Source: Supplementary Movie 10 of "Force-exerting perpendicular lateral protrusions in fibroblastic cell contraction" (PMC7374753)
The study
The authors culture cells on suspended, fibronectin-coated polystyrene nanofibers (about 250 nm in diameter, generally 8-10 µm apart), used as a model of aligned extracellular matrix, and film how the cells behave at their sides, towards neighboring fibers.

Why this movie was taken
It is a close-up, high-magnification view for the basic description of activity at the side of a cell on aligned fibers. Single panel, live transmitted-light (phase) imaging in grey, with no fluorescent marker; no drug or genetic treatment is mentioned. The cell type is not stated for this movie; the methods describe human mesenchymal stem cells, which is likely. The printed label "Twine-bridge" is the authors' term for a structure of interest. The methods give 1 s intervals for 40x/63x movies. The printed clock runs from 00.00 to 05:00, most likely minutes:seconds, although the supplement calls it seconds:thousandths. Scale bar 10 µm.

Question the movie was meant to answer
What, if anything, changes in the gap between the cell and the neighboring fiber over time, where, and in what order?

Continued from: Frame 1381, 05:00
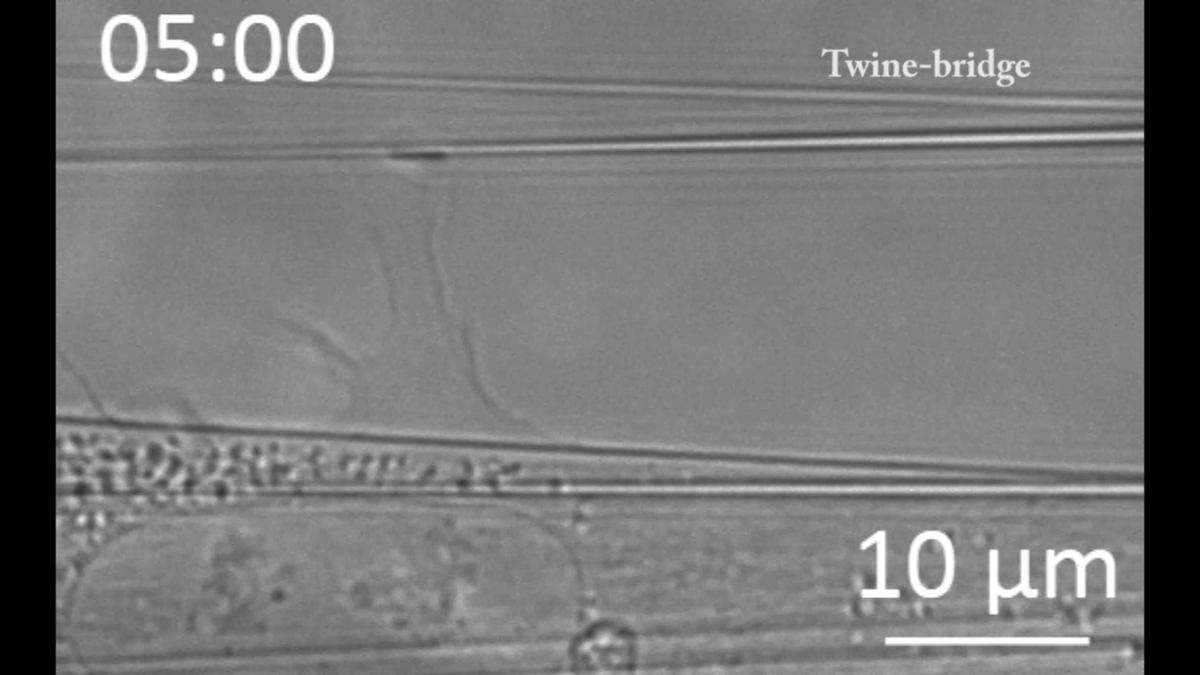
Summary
On suspended fibronectin-coated fibers, the cell has no substrate beside it, so it must push membrane into fluid and find a hold on the next fiber. Actin probably drives the outgrowth and membrane tension shapes its edges. Starting from two loose protrusions about 20 µm apart, both alongside the nucleus, the cell produced a long, thin strand by 00:17, though tilting into focus probably contributed. The strand straightened abruptly at about 00:24, and from about 00:30 a thread ran up to 5 µm beyond the fiber, then folded down by 01:31. A small sheet appeared at the strand's root by 01:31–01:44, switched sides at about 02:05, widened by 02:29 and climbed halfway across the gap by 02:58. Its free corner sharpened into a secondary twine, which approached the fiber by 03:31, pivoted around 03:35–03:41 and appeared nearly across at 03:51. Membrane then rose between the two strands, to about 3 µm from the fiber by 04:12. A lower spike collapsed around 04:07–04:12 and reopened by 04:42. From about 04:33 a second thread crossed the fiber, folded over it, and left a dark patch by 05:00, above a tapered neck. The companion protrusions rose and fell without forming a sheet.

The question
The movie answers it largely. The order is clear: one strand (00:17) that probably engages and overshoots the fiber (00:24–01:31), a sheet at its base (01:44, 02:30), a second strand from the sheet's edge (02:58–03:50), membrane filling in between the strands (03:42–04:12), and finally a tapered bridge-like structure with a patch on the fiber (05:00). These changes concentrate at one site on the flank. Attachment is less clear. The strands usually fade 1–4 µm before the fiber, and even at 05:00 their last stretch is faint. The two threads that cross and fold at the fiber, and the patch on it, are the best evidence for contact. Adhesion, actin content and force are not shown, and this is one event in one cell.

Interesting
First, the sheet began on one side of the leaning strand, withdrew by about 02:05, and then grew almost only on the other, into the acute corner between strand and flank. Strand angle or local actin and membrane supply could bias growth; I am confident of the switch and the asymmetry, not their cause. Many cells with differently angled strands, imaged with an actin marker, would test this.

Second, the lower spike crumpled within about 5 s, then reopened to 6 µm or more. It may store membrane in folds for quick reuse. I am moderately sure, since tilting could mimic it; fast volumetric imaging of a membrane marker, with actin assembly blocked after collapse, would help.

Third, the neighboring fiber moves about 0.4 µm toward the cell, slightly by 01:44 and then steadily from about 02:30, before the patch appears and without a local kink. The next fiber out moves about half as far, the cell's border moves about 0.3 µm outward, and the fiber under the cell shifts only about 0.1 µm outward. So the gap narrows and whole-field drift cannot explain it. Pull through the bridge would fit, but so would pulling outside the view. I am unsure; fiber tracking with cell-free controls, calibrated force measurement and cutting the bridge would separate them.

